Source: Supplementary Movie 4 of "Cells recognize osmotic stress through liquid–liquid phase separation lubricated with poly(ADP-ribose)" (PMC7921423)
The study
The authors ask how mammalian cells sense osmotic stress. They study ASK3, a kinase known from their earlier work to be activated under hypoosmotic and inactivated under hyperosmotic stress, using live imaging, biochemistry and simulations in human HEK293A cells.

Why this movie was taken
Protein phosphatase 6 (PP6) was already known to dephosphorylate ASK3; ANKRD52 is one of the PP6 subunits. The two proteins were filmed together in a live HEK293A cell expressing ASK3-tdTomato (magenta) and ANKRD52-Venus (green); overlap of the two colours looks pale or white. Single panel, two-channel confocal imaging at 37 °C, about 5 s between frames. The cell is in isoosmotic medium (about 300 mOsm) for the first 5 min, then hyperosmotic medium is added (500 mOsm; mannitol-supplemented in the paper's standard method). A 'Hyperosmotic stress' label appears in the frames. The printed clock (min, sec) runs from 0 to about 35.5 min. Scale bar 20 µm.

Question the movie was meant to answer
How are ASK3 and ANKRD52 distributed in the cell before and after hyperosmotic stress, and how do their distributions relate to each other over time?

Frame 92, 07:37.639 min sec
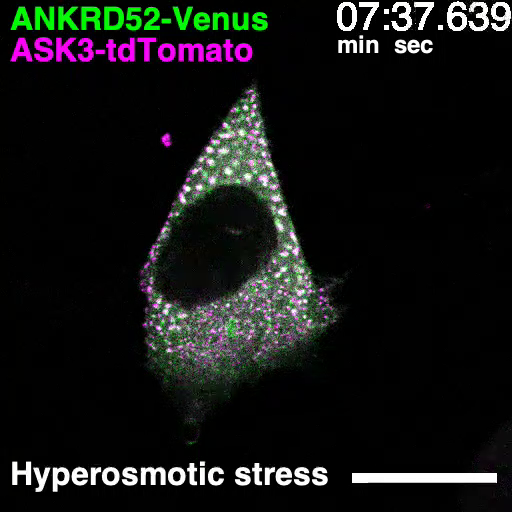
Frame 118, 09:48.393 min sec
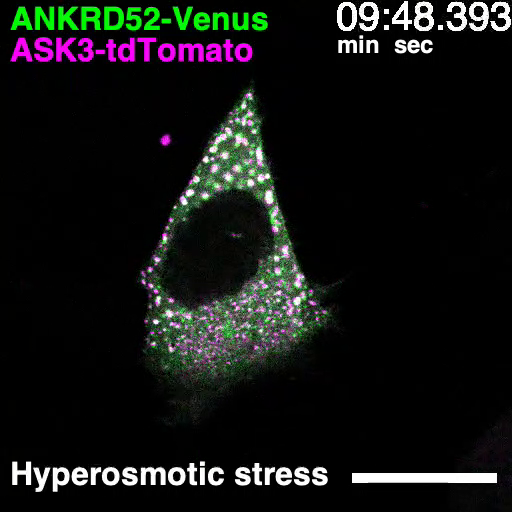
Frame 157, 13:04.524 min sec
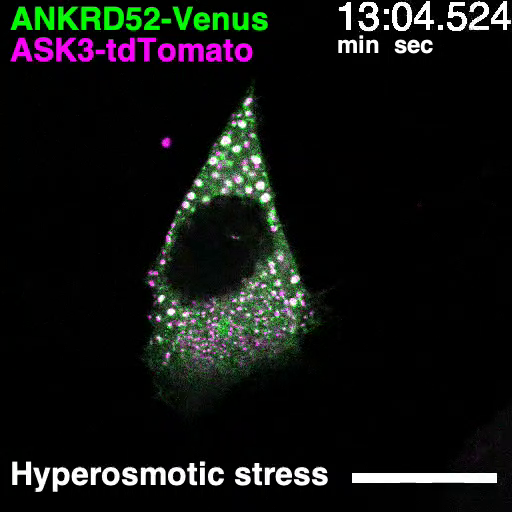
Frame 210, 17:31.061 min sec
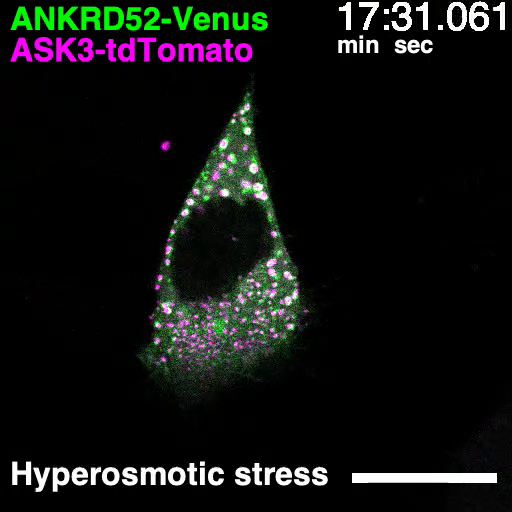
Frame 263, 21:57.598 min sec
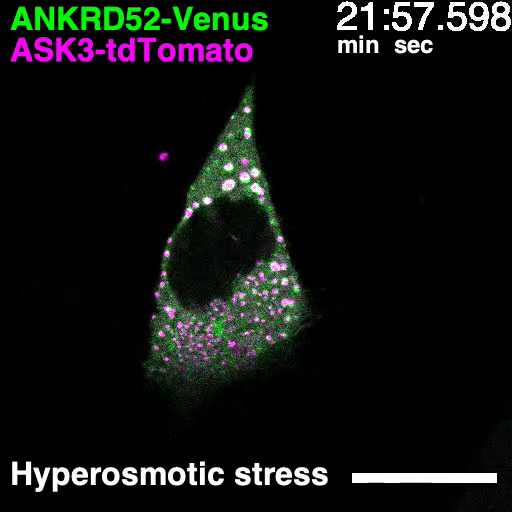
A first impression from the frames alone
Separate Venus-rich ANKRD52 patches abut ASK3 bodies instead of mixing with them. From about 10 min, small Venus-rich patches appear between ASK3 bodies and against their edges. They lie on differing sides and persist for several frames, which argues against a single channel shift. They become scarce after about 22 min. ANKRD52 may therefore form its own stress-induced assemblies that share an interface with ASK3 condensates, placing the kinase-phosphatase encounter at a boundary. The patches are near the resolution limit, so vesicles or autofluorescent organelles are not excluded.

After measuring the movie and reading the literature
Phosphatase subunit spots sit apart from kinase droplets
In one cell shrunk by concentrated medium, the phosphatase subunit ANKRD52 joins most droplets of the kinase ASK3 but also forms real small spots of its own beside and between them, as the authors already reported.

The source paper already reports this. Its Results state, citing this very movie, that ANKRD52 condensates are not completely colocalized with ASK3 condensates but move and grow while sharing phase boundaries. Fig. 3e shows it more clearly, and Fig. 7a draws it as the model.

In this one cell the patches are real. Counting only spots that reappear in neighbouring frames and lack ASK3 signal, there are 0.1 per frame before stress, 5.8 by frames 74-91 and about 15 at frames 118-150. Mock movies with identical channels, noise, compression or a one-frame delay give none, and a one-pixel shift gives 0.2, against 14 in the real data. Of 160 tracked patches, 42 lasted a minute or more and only 6 ended ASK3-positive. The ANKRD52 offset points differently at different bodies and holds its direction, so a single channel shift is ruled out.

Several measurements go against the description. Most ASK3 peaks also carry ANKRD52 (150 of 180 at frame 118), so the proteins largely overlap. Separate patches are no closer to ASK3 bodies than chance: 53% of 357 lie within 4 px, against 66% for patches taken from other times. Patches do not become scarce after 22 min; 10-12 per frame remain until about 32 min, though dimmer. Movement is mixed evidence. Patches within 7 px of a body move with it weakly (r = 0.31, against 0.09 for distant pairs and 0.96 for mixed bodies). Some may therefore be joined, but local flow or optical overlap could give the same figure.

The best explanation is that ANKRD52 makes its own stress-induced bodies, partly mixed with ASK3. What is seen is separate, transient, stress-induced Venus signal. That these bodies are condensates, that they share a true interface, and that the kinase is dephosphorylated there is untested by this movie. Out-of-focus ASK3 bodies remain possible for some patches, because ASK3-only peaks also occur (6-10 per frame) and only one plane was imaged. Vesicles cannot be excluded without a marker. Supplementary Fig. 8 is the best control: the two colours merge with a PAR-unbinding ASK3 mutant or FK866 in the same assay.

The only other movie opened shows ASK3 alone, so repetition in movies cannot be tested. What I add is a count, artefact controls, and contact and motion tests in one cell: a modest caution about wording, not a new phenomenon.

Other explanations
(1) Channel shift or acquisition lag, under 3%: global shift about 0.1-0.5 px, simulations give 0.0-0.2 patches, offset not correlated with motion.
(2) Codec or noise, under 3%: 0.0 in mock movies, 0.1 per frame before stress.
(3) ASK3 bodies out of focus with axial colour offset, about 10%: FOR, red-only peaks at 6-10 per frame in frames 74-263. AGAINST, 129 of 160 tracks never become red and the mutant merges in the same assay. One plane cannot exclude a contribution.
(4) Vesicles or autofluorescent organelles, about 8%: AGAINST, near absence before stress. Vesicles crowded by shrinkage are not excluded. The cluster near (330,224) is a separate Venus-rich object, weakly present before stress (contrast 5.6 against 2.3 in tdTomato).
(5) Quenching of Venus by dense tdTomato might flatten the core of large bodies (170 at centre, 173 at 1-2 px) but cannot make Venus-only patches; Venus-ASK3 alone sometimes shows dim centres too.

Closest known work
PMC7921423 (source; opened): same proteins, same movie, same observation and boundary model. What is left as new is only the count, the artefact controls and the contact and co-motion tests in this one cell. PMC11777248 (passages opened): plant SnRK2 kinases form condensates under hyperosmotic stress and escape PP2C phosphatase inhibition; a kinase-phosphatase condensate relation, but other proteins and opposite outcome. Seen only as search results, not opened: PMC7948973 (review of hyperosmotic phase separation) and PMC12262303 (DCP1A condensates).

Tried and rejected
Channel shift, lag and compression as causes. Patches as precursors of mixed bodies: 6 of 160 tracks in frames 92-267 end red. A Venus shell around ASK3: mean dip about 3 grey levels, and the single-colour movie shows dim centres too. Preferential contact: not above null. Checks used a misplaced or no exclusion of the Venus cluster near (330,224); counts were redone in a check, tracks and contact in a check, with the same conclusions. A check (persistence of contrast) includes the cluster and is no longer relied on. The scale bar was not located automatically, so distances are in pixels.

